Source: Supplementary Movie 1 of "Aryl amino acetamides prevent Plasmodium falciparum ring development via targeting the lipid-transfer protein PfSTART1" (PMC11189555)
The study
The authors ask what a series of small-molecule antimalarial compounds acts on in P. falciparum blood stages, and what the compounds do to parasites around the time they enter human red blood cells in culture.

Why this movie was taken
It is the vehicle (DMSO) control for a matching movie with the compound W-991. Purified late-stage 3D7 parasites were mixed with red cells and filmed live by lattice light sheet microscopy. Cyan: merozoites, MitoTracker (the title card says Red CMXRos, the methods say Deep Red FM). Magenta: Di-4-ANEPPDHQ, a membrane dye loaded into the red cells before mixing; the paper describes all membranes as magenta, including the parasitophorous vacuole membrane (PVM) around a parasite inside a red cell. Opens with a title card; text captions appear beside the image. Acquired every 15 s; printed clock (apparently min:s) reads 90:45 at the end. Scale bar 2 µm.

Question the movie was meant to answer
Without drug, how do merozoites and red cell membranes behave when they meet, and what shape does any membrane around a parasite take over time?

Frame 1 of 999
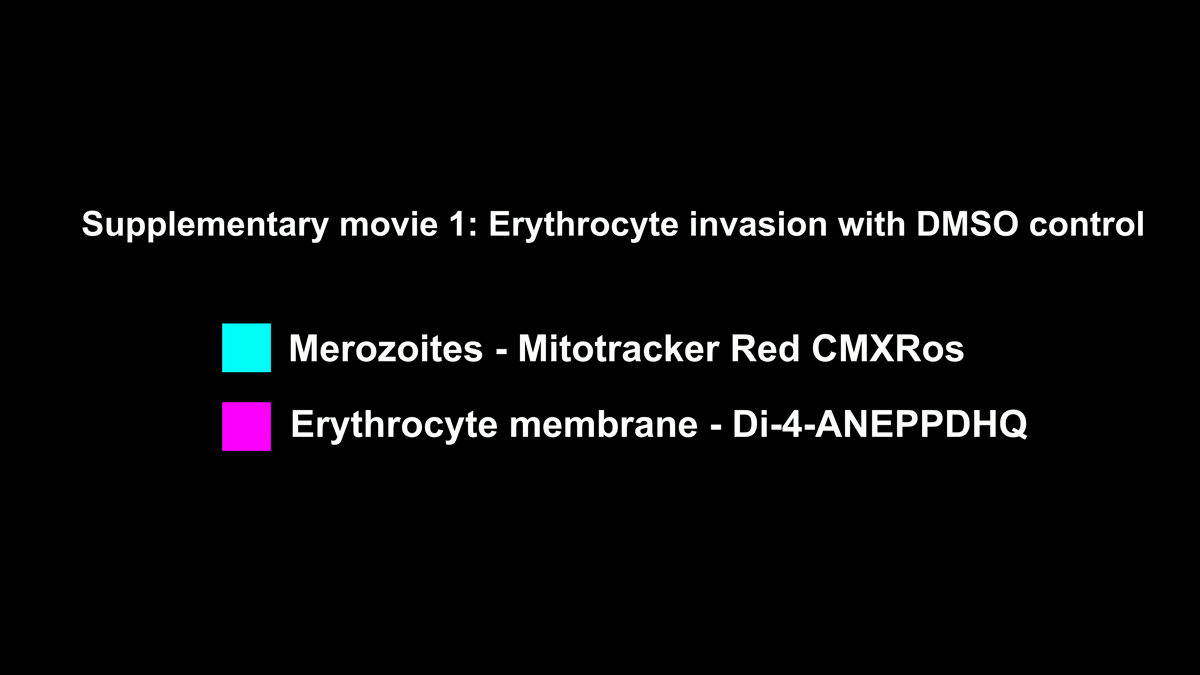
The system is the meeting of two cells: the Plasmodium falciparum merozoite, a polarised, short-lived parasite about 1–2 µm long, and the human red cell, which cannot engulf anything itself. From other work, schizonts rupture and release merozoites, which attach, deform the red cell surface and reorient their apex onto it. Rhoptry and microneme secretion then builds a tight AMA1–RON junction, and the parasite's actomyosin motor drives it inside in under a minute. The host membrane folds inward around it and, with rhoptry lipids, becomes the parasitophorous vacuole membrane (PVM), which must seal and pinch off from the surface. The red cell often shrivels into spikes (echinocytosis) and recovers, while the parasite becomes a ring.

MitoTracker marks the merozoites through mitochondrial membrane potential, so it also reports that they are energised. Di-4-ANEPPDHQ was loaded into the red cells beforehand, so labelled membrane around an internal parasite would probably be largely host-derived. This DMSO control sets the untreated baseline for whether that membrane seals, and what shape it then takes.

No cells are visible yet: the frame is a title card naming the control and the two dyes, so the starting state of parasites and red cells is still unknown.

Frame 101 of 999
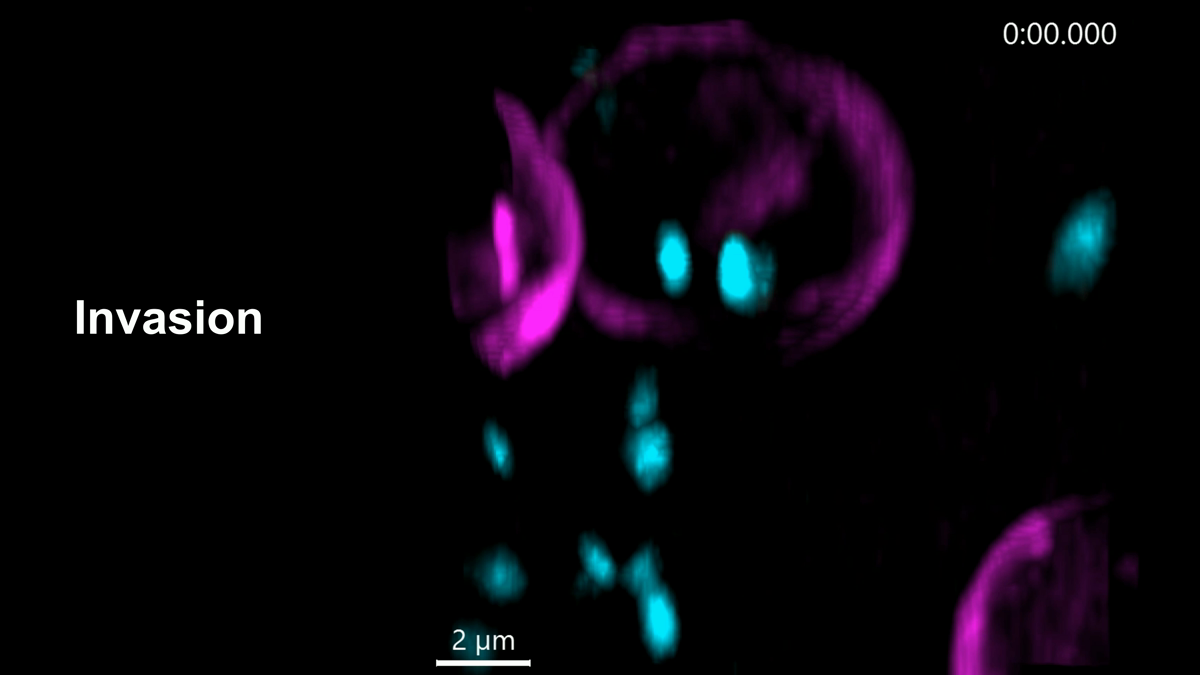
Merozoites are already free and in contact with a red cell, so egress happened before the clock starts. About half a dozen energised parasites, still holding MitoTracker, lie scattered below the central cell, probably from a schizont that burst nearby. Merozoites lose the ability to invade within minutes of release, so this is a brief window.

Two strongly labelled merozoites lie within the outline of the roughly 7 µm central red cell, close to its lower edge. The caption reads "Invasion", but neither has a clear membrane ring around it, so they could be attached to the face of the cell or just entering it. The faint Di-4-ANEPPDHQ signal beside one may be host membrane starting to fold inward, or simply the cell's dimpled surface. The break in the lower rim is not evidence of an entry pore, since a cut through the volume would look the same. The host remains smoothly rounded, without echinocytic spikes.

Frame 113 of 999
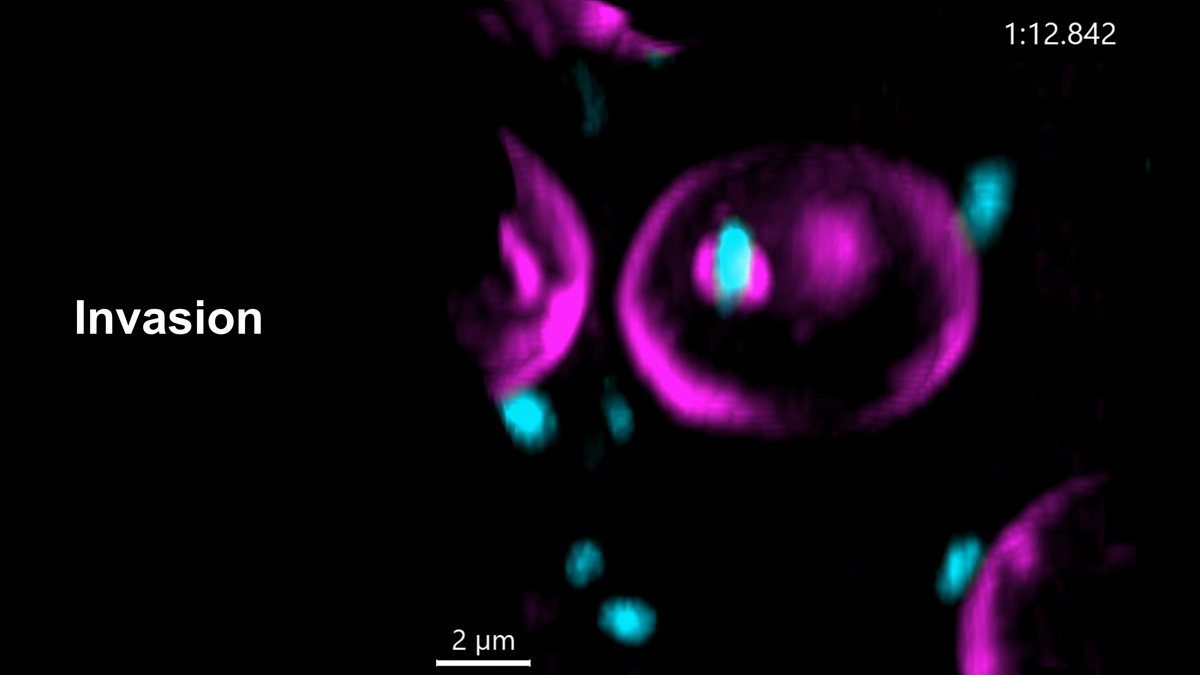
One merozoite is now gaining a coat of host-derived membrane, which supports real entry rather than simple attachment. By 0:18 the host has slid or rolled about 3 µm while this parasite barely moved, so it now lies over the cell's interior instead of near its edge, with only a faint strip of Di-4-ANEPPDHQ beside it. By 0:36 labelled membrane forms a nearly closed ring about 1.4 µm across around it, and by 0:54 two bright lobes span about 1.6 µm across their outer edges. They are probably the walls of a cup or young vacuole, formed as the parasite's motor draws red cell membrane inward through the junction. The lobes outshine the host rim, perhaps because tightly curved membrane is packed there. Membrane lying along one axis of the image is dim on the red cell rims too, so the gaps between lobes need not be openings.

The parasite sits low between the lobes at 0:54 and centrally at 1:12, so it may still be shifting within the pocket, though the host also moved. A ring in one section does not show that the PVM has sealed, because a neck could lie outside it.

The second merozoite left view by 0:18, fate unknown. Others now touch red cell edges without visible enclosure. The host turns slightly oval but shows no spikes.

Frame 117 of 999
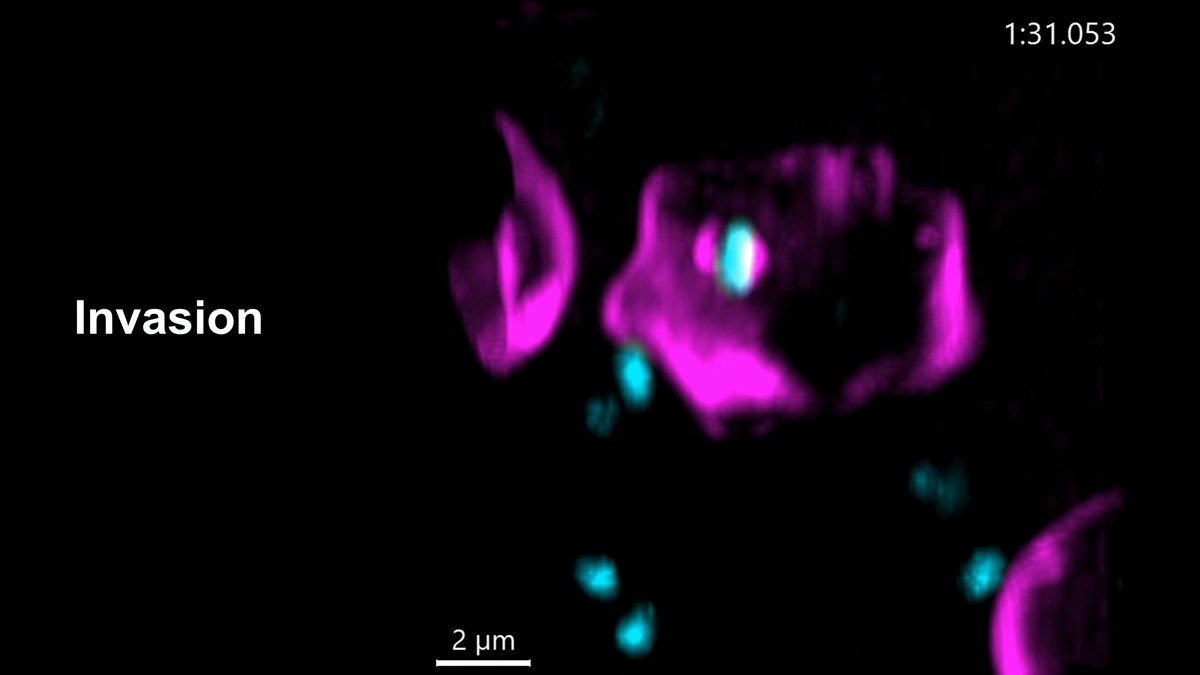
The invaded red cell has begun to shrivel, the host response called echinocytosis. Within one acquisition step, between 1:12 and 1:31, its smooth oval outline broke into corners and blunt projections, with Di-4-ANEPPDHQ signal heaped along the lower edge, probably where membrane folds. The neighbouring red cells keep smooth edges, which argues against a change in the medium and for a trigger tied to the invaded cell. The cause is unsettled: calcium entry with potassium and water loss has been proposed, but in other work blocking the calcium-activated potassium channel did not prevent the response, and remodelling of the host membrane was implicated instead (PMC8206130). Neither is measured here.

The enclosed parasite keeps its MitoTracker signal and the same two flanking membrane lobes, so its pocket persists while the host surface buckles. The timing fits entry being complete or nearly so, but does not prove the PVM has sealed.

Another merozoite now touches the host beside a projection. It might deform the membrane locally, but corners on the far side make it an unlikely sole cause.

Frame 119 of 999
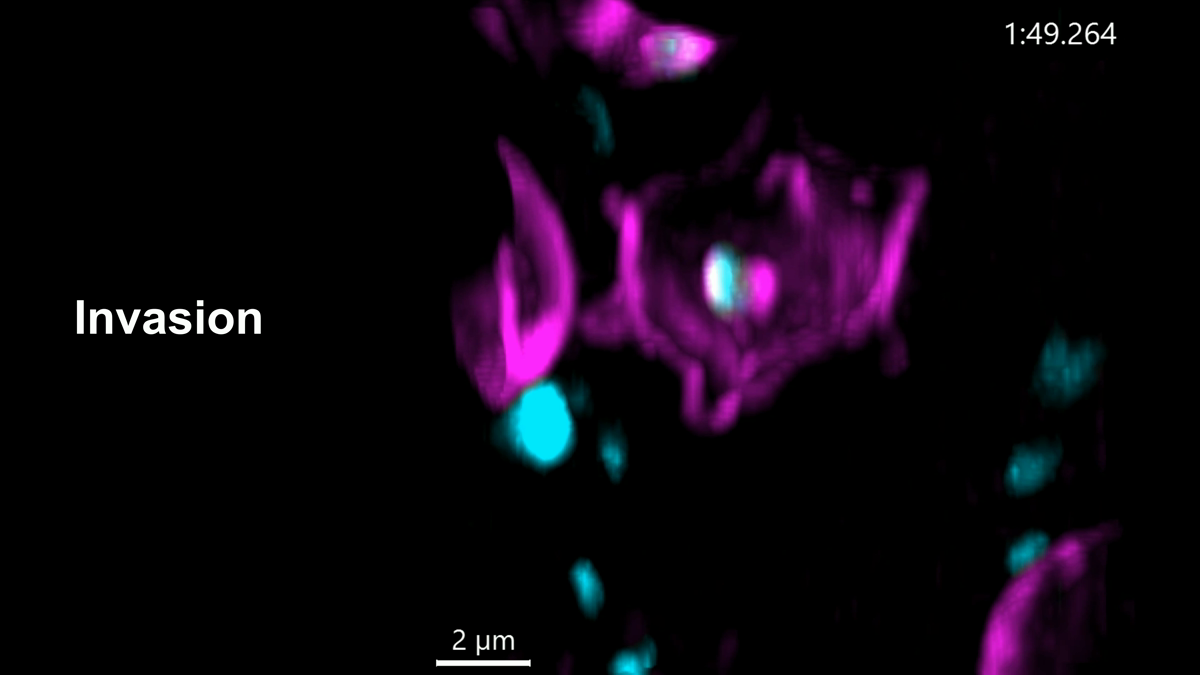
Echinocytosis deepens: by 1:49 the invaded red cell has gone from a blunt polygon to a smaller, crumpled body, its heaped lower membrane now drawn into narrow folds and spurs. Its membrane and spectrin skeleton are probably buckling outward, whether from water loss or from membrane removed and remodelled at entry. The merozoite that touched the host has left that spot, yet the spikes grew, so its contact was not sustaining them. The neighbouring cells keep smooth edges.

The parasite's pocket does not shrivel with its host. Its two membrane lobes still span about 1.5 µm, but the MitoTracker signal now overlaps the opposite lobe, so the parasite has shifted or the pocket has turned. In other work merozoites twist inside the new vacuole just after entry, which may help it seal (PMC8206130). A faint strand runs from the pocket toward the lower fold; it could be a neck still joining vacuole to surface, or just a crease, so sealing remains unresolved.

A large MitoTracker-bright body, perhaps several clumped merozoites, now abuts the neighbouring red cell. Above, another parasite signal overlaps dense membrane, but enclosure cannot be judged.

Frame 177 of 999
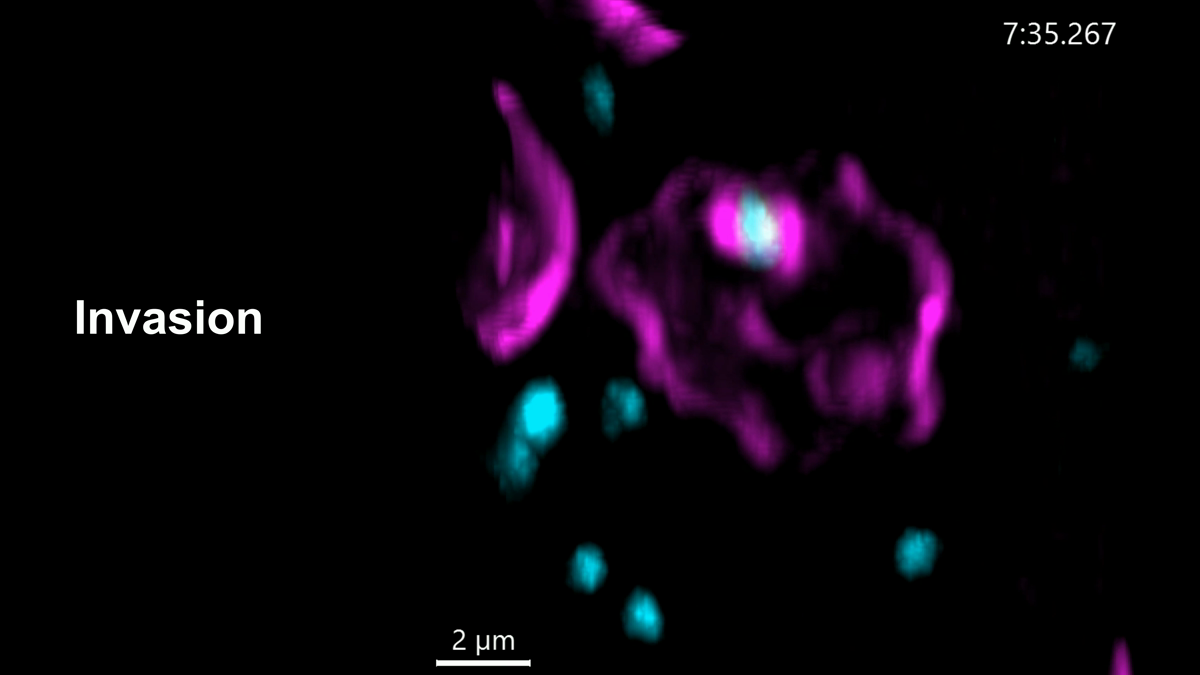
The invaded red cell stays crumpled for several minutes, then begins to relax. It keeps its spurs and folds through about 5:27; by 6:40 they are blunter, and by 7:35 the cell is wider, with a wavy rim and a clearer interior. This is probably early recovery from echinocytosis, though rotation of the cell could add to it.

The parasite's membrane compartment changes independently of the host surface. From 2:07 dense Di-4-ANEPPDHQ gathers along one side of the parasite and grows into an elongated mass by 4:51; a rounded profile about 2.3 µm wide appears at 6:40, and two lobes flank the parasite again at 7:35. These are probably different views of a turning vacuole; the extra membrane on one side could instead be a host fold or dimple lying against it. The strand to the lower fold lasts into the third minute and is then lost, weakening the neck interpretation, but sealing is unproven. Another rounded membrane patch, without MitoTracker, may be a surface fold.

Merozoites that touched the host's edge gained no membrane coat, yet those outside still hold MitoTracker.

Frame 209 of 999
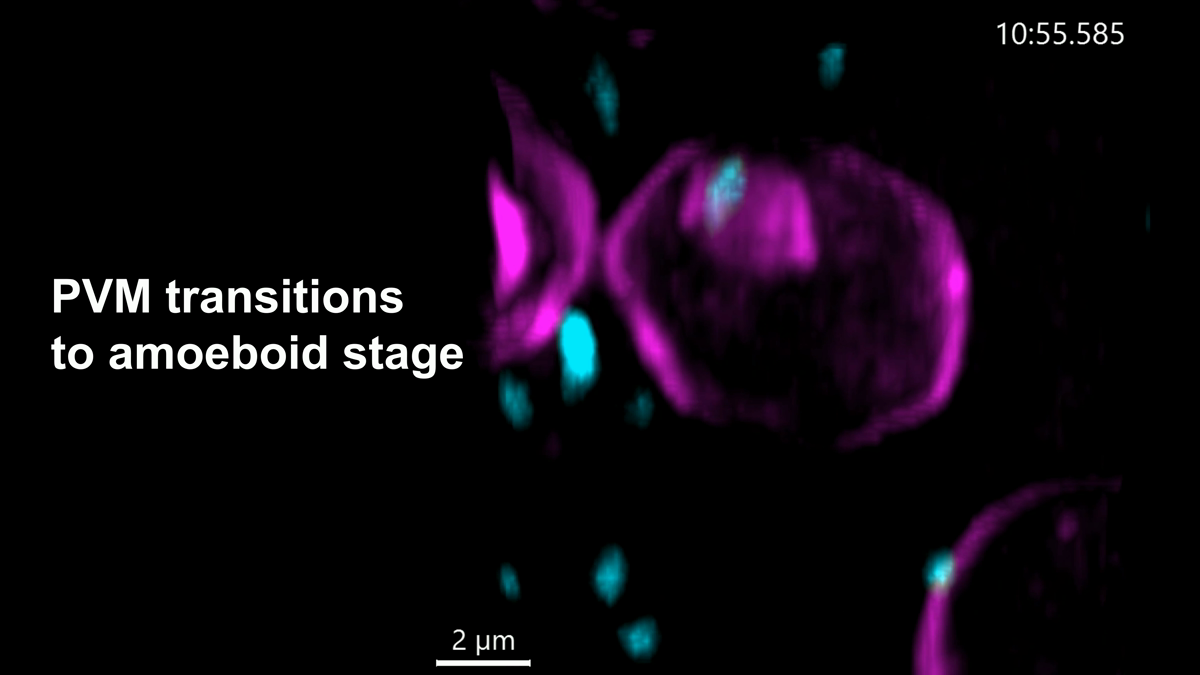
The invaded red cell recovers its shape while its parasite's compartment starts to spread. The host's edge is largely smooth by 8:48 and its internal folds fade by 9:42, probably as its skeleton pulls the membrane back to a smooth form. The rounded patch lacking MitoTracker disappears with them, supporting a surface fold.

Only then does the presumed PVM clearly change. The two compact lobes persist to about 10:01; one fades and broadens by 10:19, and by 10:55 they have opened into a dimmer, angular sheet, widening from about 2 to 2.8 µm. The same membrane is probably unfolding or flattening as the parasite loses its rigid merozoite shape. In other work, breakdown of the inner membrane complex frees the young parasite to become amoeboid, as the caption says. Turning could contribute, and repeated shape changes are not yet shown. MitoTracker is now slender and off-centre. The compartment lies near the host rim, so sealing remains unproven.

Outside, a MitoTracker-bright merozoite has come up against the edge of the neighbouring red cell by 10:55, where Di-4-ANEPPDHQ is brightening. Another red cell drifts against an external merozoite without visible deformation.

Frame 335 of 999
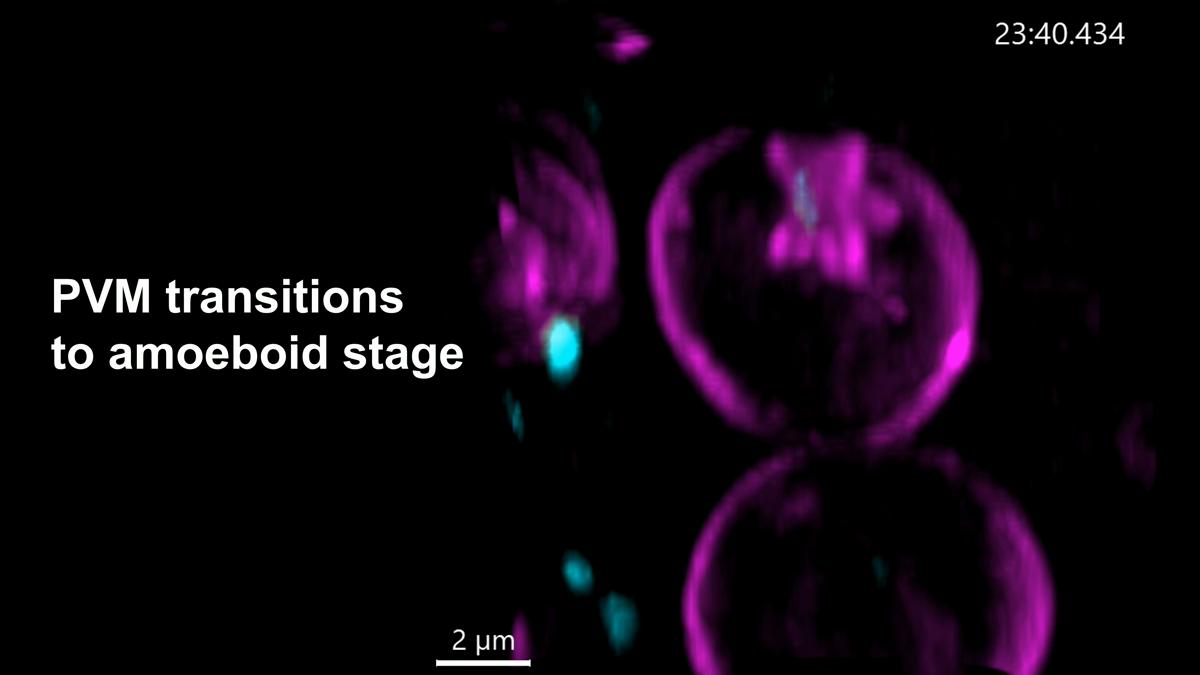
A merozoite stuck on the neighbouring red cell sets off a second host response without entering, while the enclosed parasite begins to reshape repeatedly. From 10:55 to 12:26 the merozoite sits end-on at the neighbour's edge and the Di-4-ANEPPDHQ beneath it gathers into a bright patch, probably membrane pulled or folded at the contact. Between 12:44 and 13:03 that cell crumples into ridges, while the parasite stays at the edge to 23:40. In other work merozoites prevented from entering still trigger echinocytosis (PMC8206130), so this is probably a failed invasion; chance contact with a turning cell is less likely.

Inside the first host, the presumed PVM is usually a broad, angular sheet, but it returns to two compact, bright lobes for a step or two at 11:13, 14:15 and about 17:00. A flat parasite tipping in the section, or contracting briefly, could do this. It turns lumpy with a side knob by 17:18, gains concave sides and a thin tail into the host by 21:14, and at 23:40 is waisted with lobed corners. Parasite actin and a softened cortex probably push out these arms, with the PVM following closely. The host stays smooth and rounds up, so its buckling does not explain them. The compartment still reaches the host rim, leaving sealing unresolved.

MitoTracker there stays slender and dims, perhaps through dye loss, bleaching or falling potential. A merozoite overlapping the lower red cell gains no membrane coat and fades.

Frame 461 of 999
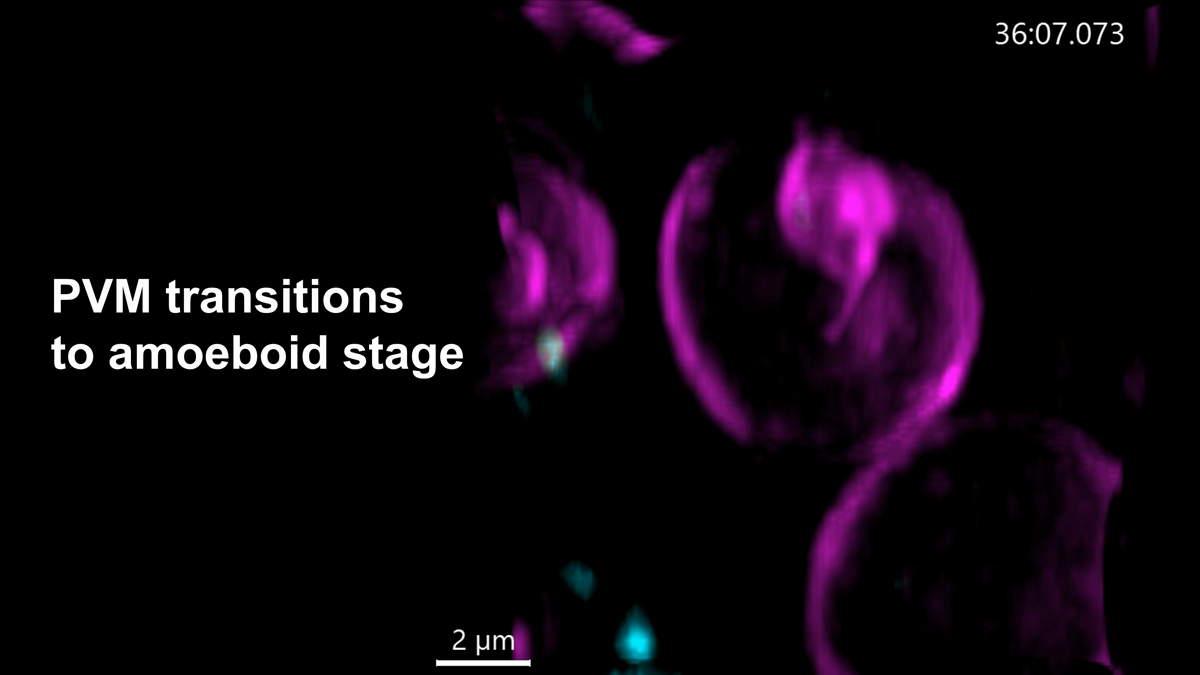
The enclosed parasite keeps cycling between spread and compact forms, so its amoeboid phase is sustained and reversible. The presumed PVM is lobed, with a side knob, through 27:18, then draws into a smoother body with one thin tail at 27:55. It sends out a side arm again at 29:08 and is smoother from 29:44 to 32:28, while the tail comes and goes. By 33:04 it has blunt arms, and by 36:07 it is compact again with a curved tail about 2 µm long. A bright spot on the host rim barely moves, which argues against rotation of the whole red cell, though the vacuole could still turn inside it.

Parasite actin probably drives the arms. The tail could be a thin pseudopod wrapped in PVM or an empty membrane tubule, since it carries no MitoTracker. It points into the cytoplasm, so it is not a neck to the surface; the compartment's contact with the rim still leaves sealing unproven.

MitoTracker in the parasite is almost gone by 36:07. The merozoite stuck on the neighbouring cell also dims from about 25 minutes, without having entered, so the loss is not special to the enclosed parasite. A third, free merozoite remains bright, so uniform bleaching alone is unlikely. The host stays smooth.

